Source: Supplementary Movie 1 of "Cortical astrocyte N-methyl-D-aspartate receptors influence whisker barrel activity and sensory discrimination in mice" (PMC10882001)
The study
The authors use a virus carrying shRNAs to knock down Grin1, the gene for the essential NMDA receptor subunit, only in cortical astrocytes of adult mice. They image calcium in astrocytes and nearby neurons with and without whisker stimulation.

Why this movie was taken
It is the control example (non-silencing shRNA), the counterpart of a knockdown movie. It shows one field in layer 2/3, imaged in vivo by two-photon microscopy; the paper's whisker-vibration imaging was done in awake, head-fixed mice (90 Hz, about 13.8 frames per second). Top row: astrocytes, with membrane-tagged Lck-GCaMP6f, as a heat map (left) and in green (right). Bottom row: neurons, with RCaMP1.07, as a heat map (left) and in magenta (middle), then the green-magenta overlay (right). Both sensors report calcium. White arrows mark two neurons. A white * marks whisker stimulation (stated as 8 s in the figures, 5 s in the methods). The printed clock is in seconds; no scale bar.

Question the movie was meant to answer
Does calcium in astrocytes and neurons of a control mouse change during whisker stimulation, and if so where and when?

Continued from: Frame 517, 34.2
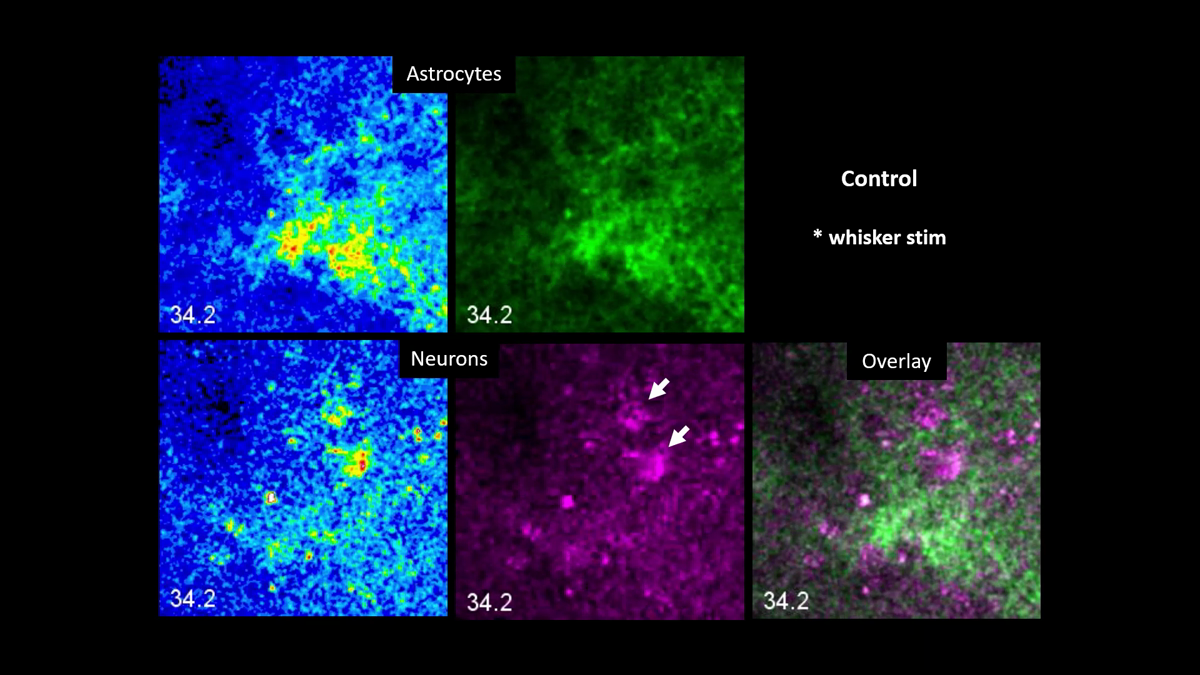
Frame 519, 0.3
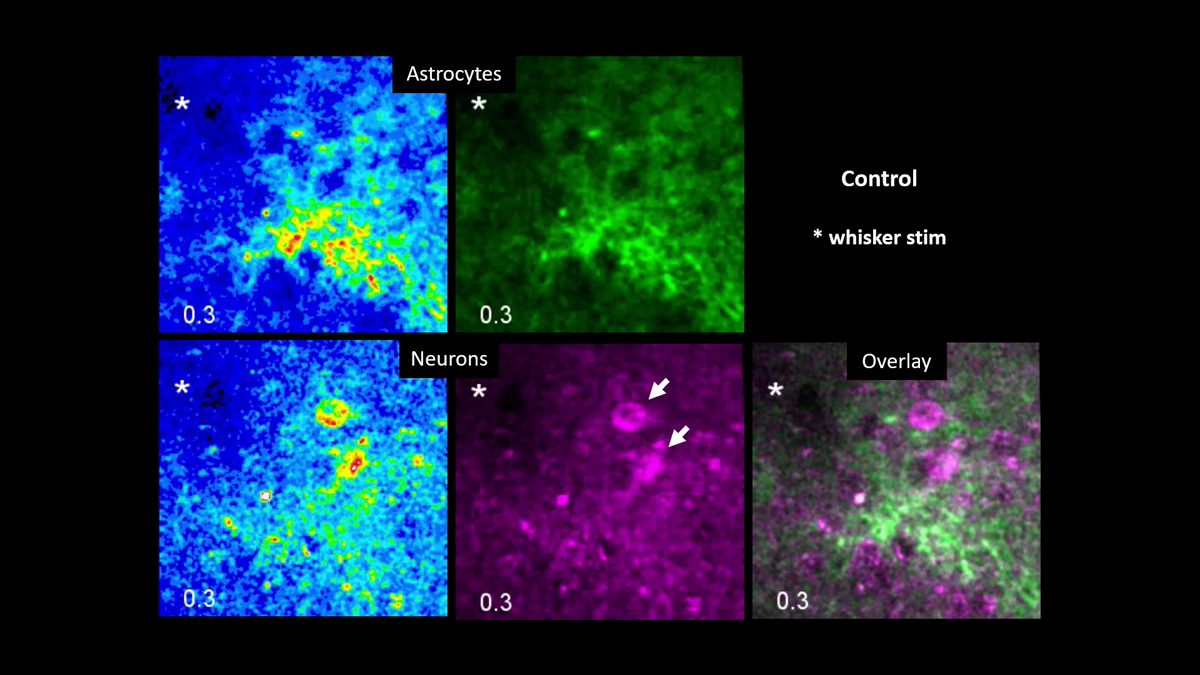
The neurons and astrocytes are back at the start of the first stimulus as the recording loops, so the change from 34.2 s is neither a third response nor a recovery. Both arrowed neurons already carry calcium at 0.3 s: the upper soma forms a smooth, strong ring, where at 34.2 s it was weak and broken, and the lower one is compact, without its long process. The plane has probably shifted too, since different RCaMP1.07 puncta are visible and the astrocyte branches are crisper, so the two moments can't be compared as calcium levels.

In the astrocytes, the spot well above the central patch and the hot point on its lower edge are again bright, so they probably reflect activity present from the recording's start, or sharper focus on a dense process. The spot just off the patch's upper edge lines up with the autofluorescent spot, so I would not count it as a microdomain.

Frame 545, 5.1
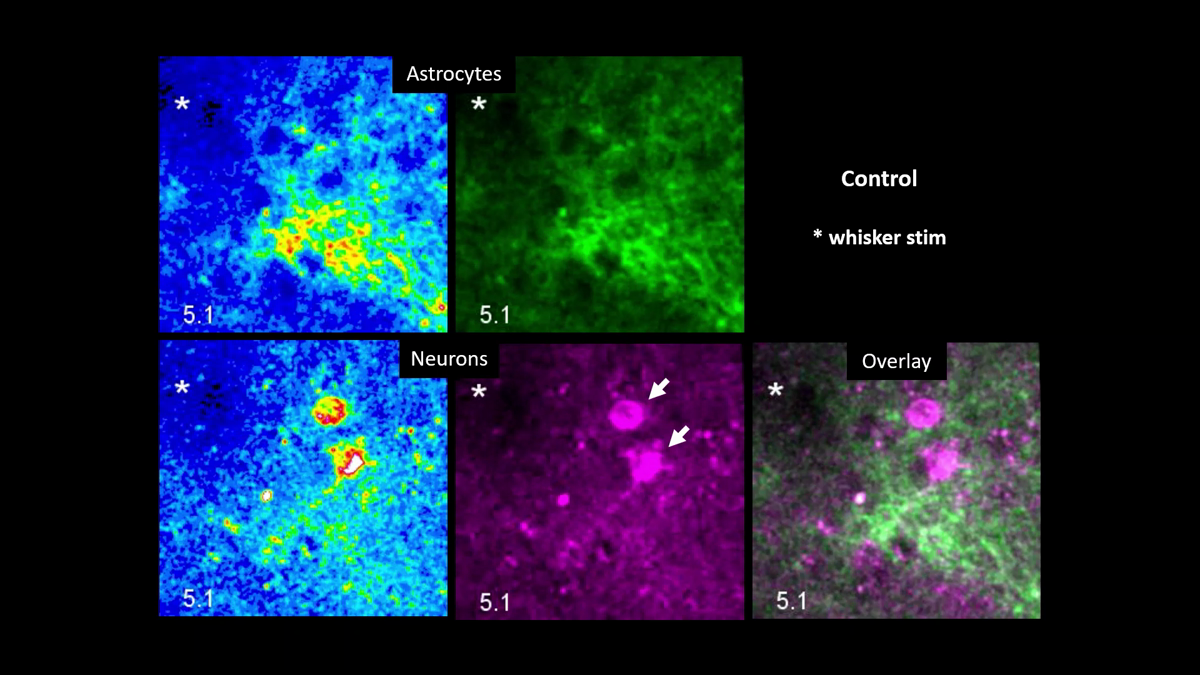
Whisker input loads both arrowed neurons with calcium again as the first stimulus replays, so this adds no trial. The lower soma is close to its peak by 0.9 s. Its long process stands out by 2.1 s along with a finer one on the opposite side, so calcium probably enters several dendrites through synaptic input or back-propagating spikes. A structure near the lower edge is bright at about 0.6–2.4 s and then subsides, possibly another neuron responding early. By 5.1 s the long process has faded while short stubs around the soma stay bright, and a plane shift begins then, so focus is a likely contributor. Over the same interval the upper neuron brightens and its ring partly fills in. Stronger cytoplasmic signal could do that, but so could a slight focus shift off the nucleus.

The astrocytes rise slowly by a few percent, in the central patch and across the field, while the neurons are already high. The two spots above the patch at 0.9 s are dimming at 2.1 s and are gone by about 3.5 s. Near the lower edge, one spot appears from 3.9 s and another at a branch end is hot at 5.1 s, while stimulation continues. These microdomains follow the neuronal rise by seconds, consistent with a delayed local response, though spontaneous events remain possible.

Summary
Whisker deflection drives cortical circuits that make layer 2/3 neurons spike and take up calcium, while astrocyte processes around the same synapses answer more slowly. The recording holds two stimuli; everything after 34.2 s is replay, and a jump at 14.7–15.0 s shows that two separate stretches were probably joined. During the first stimulus (mark on at 0.0, off at about 6.1 s) both arrowed neurons and the neuropil are high: the lower soma is near its peak by 0.9 s with a process out by 2.1 s, the upper strongest at 5–6 s. They decline to 13.8 s. After the jump the lower neuron is already loaded, without stimulation. The second stimulus (about 19.0–28.1 s) gives an early neuronal peak near 21 s, including a soma-like structure beside the autofluorescent spot, then a dip and a larger response from about 23 s, which falls by 29–30 s. Astrocytes show a weak diffuse rise during each stimulus that outlasts the neuropil response. Brief hot spots sit on it, notably around the lower arrowed soma (24–28 s), near the lower edge (4–8 and 27–28 s), away from the patch, and, without stimulation, on a branch (16 s).

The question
Largely answered for this one field. Neurons: yes, calcium is raised during both stimuli in the arrowed somata, the lower neuron's process and the neuropil, and falls within about a second of each ending. The first stimulus lacks a baseline, and the lower neuron is loaded before the second, so the upper neuron and neuropil give the cleaner onset, about 1 s after the mark. Astrocytes: yes, in two ways. The displayed diffuse signal rises about 7% during the second stimulus (19–20 against 27–28 s), lags the neuropil by roughly 2 s and returns by about 32 s; the first stimulus shows the same rise and late fall. Local spots also appear, but similar ones occur without stimulation (16, 30–31 s), so two trials cannot show which are evoked. NMDA receptor involvement needs the knockdown comparison across animals.

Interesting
1. Astrocyte calcium rises diffusely and late, and outlasts the neuropil response in both trials. Slow receptor-driven store release would fit, and other somatosensory cortex work finds a delay of several seconds [PMC7378834]. I am fairly confident of the timing and less of the cause, since focus or blood-flow changes could contribute. Many trials with a calcium-insensitive membrane marker, with and without astrocyte Grin1, would test it.

2. Astrocyte processes touching the lower arrowed soma light up at 24–28 s, after that neuron has filled with calcium. Transmitter or potassium released around an active cell could do this, or chance. Confidence in the event is high, in the link low, because it is absent around the same soma in the first stimulus. Driving that single neuron optically while imaging its perisomatic astrocyte processes would test it.

3. The lower neuron is loaded at 15.0–18.9 s before any mark, while the upper neuron and neuropil stay near baseline. This could be firing in one cell or a small ensemble, but the jump hides its onset. An uncut recording with whisker video and electrical recording would separate self-whisking from internal activity.

